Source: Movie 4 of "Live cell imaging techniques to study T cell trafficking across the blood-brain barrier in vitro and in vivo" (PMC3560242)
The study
The authors describe imaging methods for T cells at the blood-brain barrier, in a flow chamber and in living mice. Here they film through a cervical spinal cord window in anaesthetised C57BL/6 mice with EAE, a model of multiple sclerosis, induced with MOG35-55 peptide.

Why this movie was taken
It is the control condition. Activated OT-I CD8+ T cells, labelled with CellTracker green and pretreated for 20 min with rat IgG isotype control, are infused through the carotid artery (one aliquot, 1.3 x 10^6 cells in 100 µl). Greyscale epifluorescence video, one field, 10x objective. TRITC-dextran (plasma marker) is shown first; the filter is then switched to show the labelled T cells. The large spinal cord collecting vein is at the bottom, with white matter microvessels above it. The printed clock runs from 00:05:07.66 to 00:17:10.26 (apparently h:min:s); with only 210 frames, footage is probably cut. Frame interval unknown; no scale bar.

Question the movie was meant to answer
How do the infused T cells behave in these vessels during and just after infusion?

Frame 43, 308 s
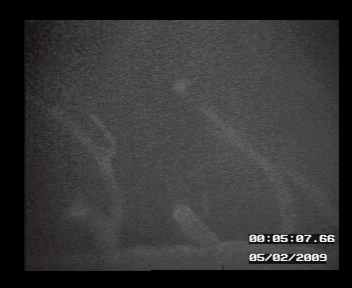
The system is the blood-brain barrier of an inflamed cervical spinal cord. White matter microvessels converge on a large collecting vein, and dextran in the plasma outlines their lumens. Blood normally leaves the white matter through such venules, whose endothelium is sealed by tight junctions and, in healthy animals, captures few lymphocytes. In EAE this endothelium is known from other work to upregulate adhesion molecules such as VCAM-1 and ICAM-1, so passing activated T cells can be caught by their α4β1 and LFA-1 integrins against the shear of flow. The OT-I cells recognise ovalbumin rather than myelin, so any arrest here probably reflects adhesion to the vessel wall rather than recognition of a myelin antigen. Isotype IgG should leave their adhesion receptors unblocked, making this the baseline for capture.

At this moment the vessels are mapped but no T cells can be seen, as expected with the plasma marker on view. Several branches, including one short, wide vessel, join the vein, and their dextran signal shows that plasma has reached them. Rounded bright ends probably mark vessels turning deeper into the cord. The tracer looks mostly confined to vessels, but the faint, hazy signal cannot exclude a small leak, and one still frame cannot show flow.

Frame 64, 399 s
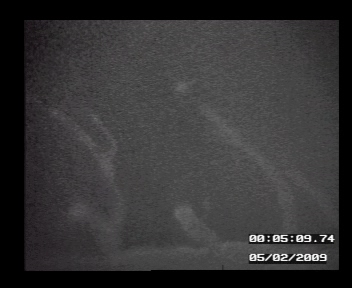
The vascular network did not visibly change, and by the printed clock only about 2 s passed. Plasma still fills the same branches and the collecting vein, with no vessel opening, closing or lastingly changing in calibre. The left-hand branches and the small vessel ends sharpen and fade at different moments, then largely recover. The vessels therefore probably lie at different depths, with breathing or refocusing shifting which are sharp; this is not dilation or a change in filling.

No dextran halo grows around the vessels, but 2 s is far too short to test whether the inflamed barrier leaks. Evenly mixed dextran also gives flow no moving landmark: a perfused vessel and a stagnant, plasma-filled one could look alike here. Labelled T cells, once visible, would reveal flow by travelling through these lumens, and capture by stopping against the wall. None can be seen yet, so adhesion remains untested.

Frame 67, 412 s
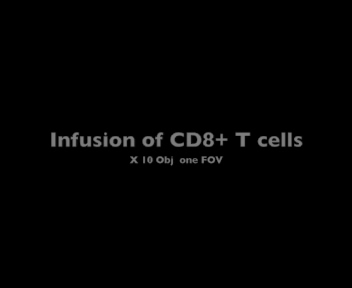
The vessels and T cells are out of view here: a title card announces the infusion of CD8+ T cells into a single field, so nothing can be said about flow, leak or adhesion over this interval. With no printed clock, the biological time that passed is also unknown.

The route of infusion shapes what to expect. Cells given through the carotid artery probably reach the cervical cord on their first arterial pass, before the lungs can trap many of them. They must squeeze through capillaries before entering the venules that drain to the collecting vein. Activated CD8+ T cells are enlarged blasts, so a cell that stops in a narrow vessel could be physically lodged. A cell held against the wall of a wider venule, while others pass it, would be better evidence of integrin-mediated capture.

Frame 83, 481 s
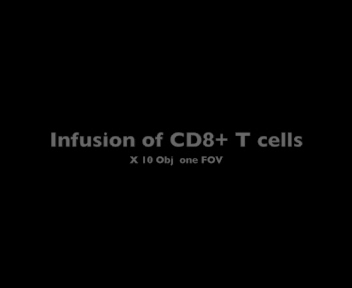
The vessels and T cells remain hidden behind the title card, so this interval shows nothing about the system. Its fading lettering is an editing transition, and the 69 s in the labels cannot be read as time the T cells spent in the circulation.

When footage returns with the T-cell filter, CellTracker will report the infused cells but no longer the plasma, so vessel positions will have to be carried over from the dextran map. The speed of each cell will then matter: a free-flowing cell should cross the field as a brief streak, a rolling cell should move far more slowly along the wall, and a captured cell should stay put. In other work on spinal cord vessels, T cells have been seen both to roll and to stop abruptly, depending on the state of the endothelium. Which of these the OT-I cells use here is still unknown.

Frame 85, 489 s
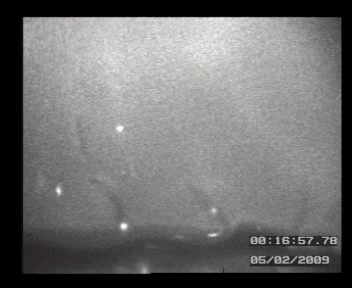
Labelled OT-I T cells have now reached the cord's microcirculation. Several compact CellTracker-bright cells lie in the white matter and near the collecting vein, about 11 min 50 s after the first dextran view by the printed clock. The vein and its larger branches show as dark bands, probably because haemoglobin absorbs light against the hazy tissue background, so my earlier expectation that vessel positions would have to come from the dextran map alone was too strict.

One round cell sits where a branch joins the vein, and a fainter one, perhaps deeper, lies along a neighbouring branch. Cells there have probably passed the capillaries and entered venules, where adhesion is expected. Their compact outlines fit arrest or slow rolling, but one frame cannot separate these. A flattened, elongated signal at the vein's edge, with dimmer smears nearby, may be cells carried by flow during the exposure. The cell higher in the white matter has no clear vessel outline, so it could be lodged in a capillary.

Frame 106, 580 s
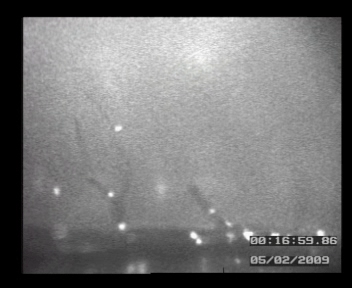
The cord's vessels are now receiving a denser wave of OT-I cells, and some are held while others flow past, which is good evidence for capture. Over about 2 s by the printed clock, the four compact cells seen before kept their places relative to the vessels, shifting only together as the tissue moved about twice a second, probably with breathing. Streaks appeared repeatedly upstream of the cell in the right-hand branch, and others lay downstream of it. Streaks also ran down the left-hand branch to the cell at its mouth, and the brightest recurred in a vessel beside the leftmost cell; none of these cells was displaced. That favours integrin-mediated arrest over plugging, though the molecules are not shown. The higher cell now appears to lie along a thin dark vessel, so lodging remains possible there.

A blurred, probably deeper cell between the branches appeared about 0.4 s in and then stayed. In the left-hand branch several cells came down toward the vein, one keeping its place between the last two frames. In the collecting vein, T-cell signals change position almost every tenth of a second, as streaks or spots. Compact shape alone therefore does not show arrest; pulsatile flow could explain it.

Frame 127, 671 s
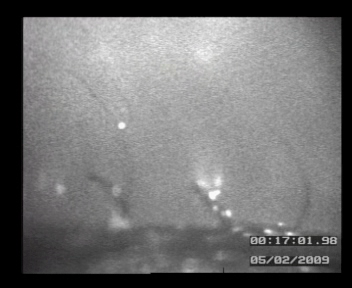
The right-hand branch now takes in a dense cluster of OT-I cells, so supply and local flow, as well as adhesion, shape what is seen over these roughly 2 s by the printed clock. A bright, blurred mass appeared at the branch's upper end, probably rising from depth, and then resolved into several cells. These lingered and moved only slowly toward the vein, which could mean crowding, clumping, rolling or a lull in flow. Among them, the previously held cell stayed in its place while others streaked by, supporting wall capture.

In the left branch one cell probably rolled: it came down in small, nearly continuous steps for about 1.2 s, at some six to eight cell diameters per second, while another cell streaked past it toward the mouth. It nearly reached the cell held there, and crowding and blur then hide its fate and the held cell's final state. The higher and leftmost cells stayed put. In the far-right curved vessel a cell ran down to the vein in about half a second.

The deeper cell between the branches stayed until early in this interval, almost 2 s in all, then shifted and vanished within about 0.2 s, so its stop was probably temporary. Cells in the vein alternated between streaks and spots, consistent with pulsatile drainage.

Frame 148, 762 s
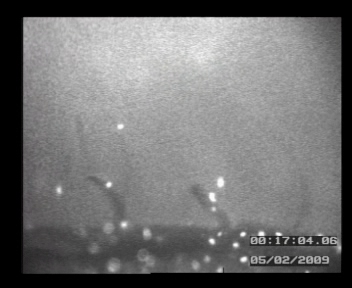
The OT-I cells now separate into passing and held populations. The wave in the right-hand branch has thinned, with cells draining into the vein. The cell held there from the start is still in place as a small spot, now about 6 s by the printed clock, so it outlasted the whole cluster. Just above it, an elongated signal that may be two cells, and an upper one perhaps in a feeding tributary, have persisted for most of these 2 s. Streaks and smears pass downstream and vanish, so flow probably continues and these signals are more likely adhering than jammed. Another cell paused at the branch mouth for nearly 1 s, creeping slightly toward the vein, then left: a brief hold that failed.

In the far-right curved vessel, one cell was carried down to the vein within 0.4 s, at roughly 50 cell diameters per second, a free-flowing speed. A new cell entered the left branch much more slowly, decelerated over about 0.3 s and then stayed within about a cell width for the last 0.5 s, either an early arrest or a lull in flow. The cell at this branch's mouth, previously uncertain, is clearly still held, as are the leftmost and higher cells.

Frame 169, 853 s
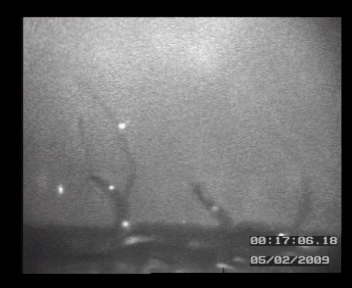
The OT-I cells in this interval show arrest without occlusion. A cell came down from upstream onto the higher cell and touched it for about 0.3 s, and streaks then left just downstream and travelled on into the left branch. The higher cell stayed fixed while its neighbours slipped past, which favours wall adhesion over the lodging I had kept open. The last of these passing cells ran from the higher cell to the left branch's mouth in about 0.3 s. Streaks also converged from both arms of that branch past its two held cells. As they passed, the newer of these slipped about one cell width downstream, then held for over a second, supporting early arrest rather than a lull.

In the right branch, the two larger signals I judged adherent swept into the vein within about a second, so their hold lasted only a couple of seconds. The small spot stayed, so neighbours under similar flow met different fates, probably reflecting how firmly each was bound. A new cell also stopped at the wall of the collecting vein, beside the mouth of the far-right vessel, about 0.5 s into the interval and has kept its place since. The leftmost cell also held. Survival over this 2 s shows resistance to shear, not yet lasting adhesion or crossing of the barrier.

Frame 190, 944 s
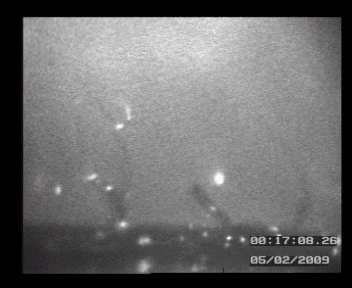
Six OT-I cells kept their grip while the supply of new cells continued around them. The higher, leftmost, left-branch-mouth and right-branch cells have now held for about 10 s by the printed clock, apart from the earlier uncertainty at the left mouth. The newer left-branch cell and the one at the collecting vein's wall also stayed, each for over 3 s, and the final sideways shift of all these cells together is tissue movement.

In the left branch, traffic streamed in repeatedly, with cells appearing upstream of the newer held cell and just downstream of it. In the right branch, streaks reached or overran the small spot several times and were gone a few tenths of a second later, leaving the spot in place. That favours firm binding, probably through integrins, over a general lull in flow. A short tail lay against the higher cell's side for about 0.2 s early on, and a curved streak appeared just upstream of it at the end, from a different direction than its dark feeding vessel. This suggests that it sits where two small vessels join.

A bright signal sharpened beside the right branch's upper end over 0.3-0.4 s. It is probably a cell or clump rising from depth, like the earlier wave, and its fate is unknown.

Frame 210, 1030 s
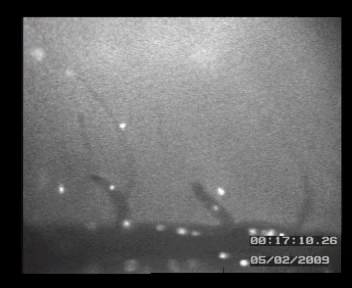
OT-I cells meeting this inflamed endothelium show several fates at once. The bright cell whose fate was open dropped down beside the right branch within about 0.1 s, then kept its place for about 1.9 s, blurring briefly as the tissue moved. It probably stopped in a feeding tributary, though lodging there remains possible.

The cell arriving as a streak at the higher cell slid past it in about 0.2 s, then slowed sharply. It descended the left branch's right arm in even, compact steps at about 11 cell diameters per second, taking about 1.1 s to reach the mouth cell; an earlier cell on the same route needed about 0.3 s. Faster streaks still passed in the other arm, so rolling is more likely than slow flow alone. In that arm a passing cell briefly overlapped the newer held cell without dislodging it.

The higher, leftmost, left-mouth and right-branch cells have now held for about 12 s. The last faded during blurring and passing traffic, then reappeared in place. The cell at the vein's wall also held, for nearly 6 s. Two hazy signals newly arrived along the higher cell's feeding vessel show that supply continues. Capture therefore occurs under isotype IgG, but the responsible integrins and durable adhesion remain untested.

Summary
White matter venules drain into a spinal cord collecting vein, and dextran showed that plasma filled them (printed clock 00:05:07–00:05:10). After a cut, OT-I T cells were visible from about 00:16:57 to 00:17:10, at about ten images per second. Blood carried them through the branches in pulses and waves, with a dense cluster entering the right branch midway. Most cells drained onward, and signals in the vein alternated between streaks and compact spots.

A minority stopped. Four cells (higher, leftmost, left-branch mouth and right branch) kept their places relative to the tissue for about 12 s, apart from a spell of crowding and blur at the left mouth. Others settled partway through and remained: one in the left branch for about 6–7 s, one at the collecting vein's wall for nearly 6 s, and one beside the right branch for about 2 s. Further cells held only for a second or a few and then swept into the vein. Because traffic passed several held cells, and cells touched the higher one and slipped by, they were probably gripped by the vessel wall rather than plugging it. Inflamed endothelium presenting VCAM-1 and ICAM-1 is the likely partner, but no adhesion molecule was shown. No cell was seen leaving a vessel.

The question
During infusion, most OT-I cells pass through, while some stop abruptly or stay held against flow for seconds; a few release again. Two cells in the left branch probably rolled, at roughly 6–11 cell diameters per second while others streaked past; a free cell in the far-right vessel covered about 50. Without a scale bar this is only a ratio. If a blast is about 10 µm wide, it is near the fast end of the 10–100 µm/s range for rolling and above the 18 µm/s average reported in cervical cord microvessels, where rolling in established EAE needs PSGL-1 and selectins (PMC5387098). Slow flow near the wall is not excluded.

The movie answers the question partly. The labelled frames at 580, 853 and 1030 s show the persistent cells, the intervals ending at 853 and 944 s show traffic passing them, 671–853 s shows brief holding, and those ending at 671 and 1030 s show probable rolling. What happens after infusion is not resolved here: about 12 s of T-cell footage ends with cells still arriving. The paper's companion movie returns to this field about 12 min later, after the full dose. Labelled cells then lie within about a cell width of the higher, left-mouth, newer left-branch and right-side sites, though not at the leftmost one. That suggests some arrests lasted, but a site could have been refilled. Crawling and crossing remain untested here, and without a blocking-antibody comparison this control cannot identify the receptors.

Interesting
First, three persistent cells sat near confluences: one at the left branch's mouth, one where small vessels seem to join, and one on the vein's wall beside the far-right vessel's mouth. Slower or disturbed flow, or local adhesion-molecule patches, could favour capture there. Confidence is low with so few cells. Mapping arrest sites, flow velocity and VCAM-1/ICAM-1 across many venules would test it.

Second, the left and right branches carried repeated traffic, whereas few cells appeared in the far-right vessel. Arterial territories may receive unequal shares of the infusate, so arrest counts would partly reflect delivery. Confidence is moderate for the difference, low for its cause; depth could hide cells. Simultaneous plasma imaging and cell counts per vessel would separate delivery from adhesion.

Third, the tissue shifted about 2.4 times a second, probably with breathing, but vein signals did not clearly switch between streaks and spots at that rhythm. Heartbeat is a candidate, though ten images per second would undersample a mouse heart. Confidence is moderate that flow varied, low about its source. High-speed imaging with ECG, respiration and infusion-pressure recording could identify the rhythm and show whether cells arrest during slow phases.

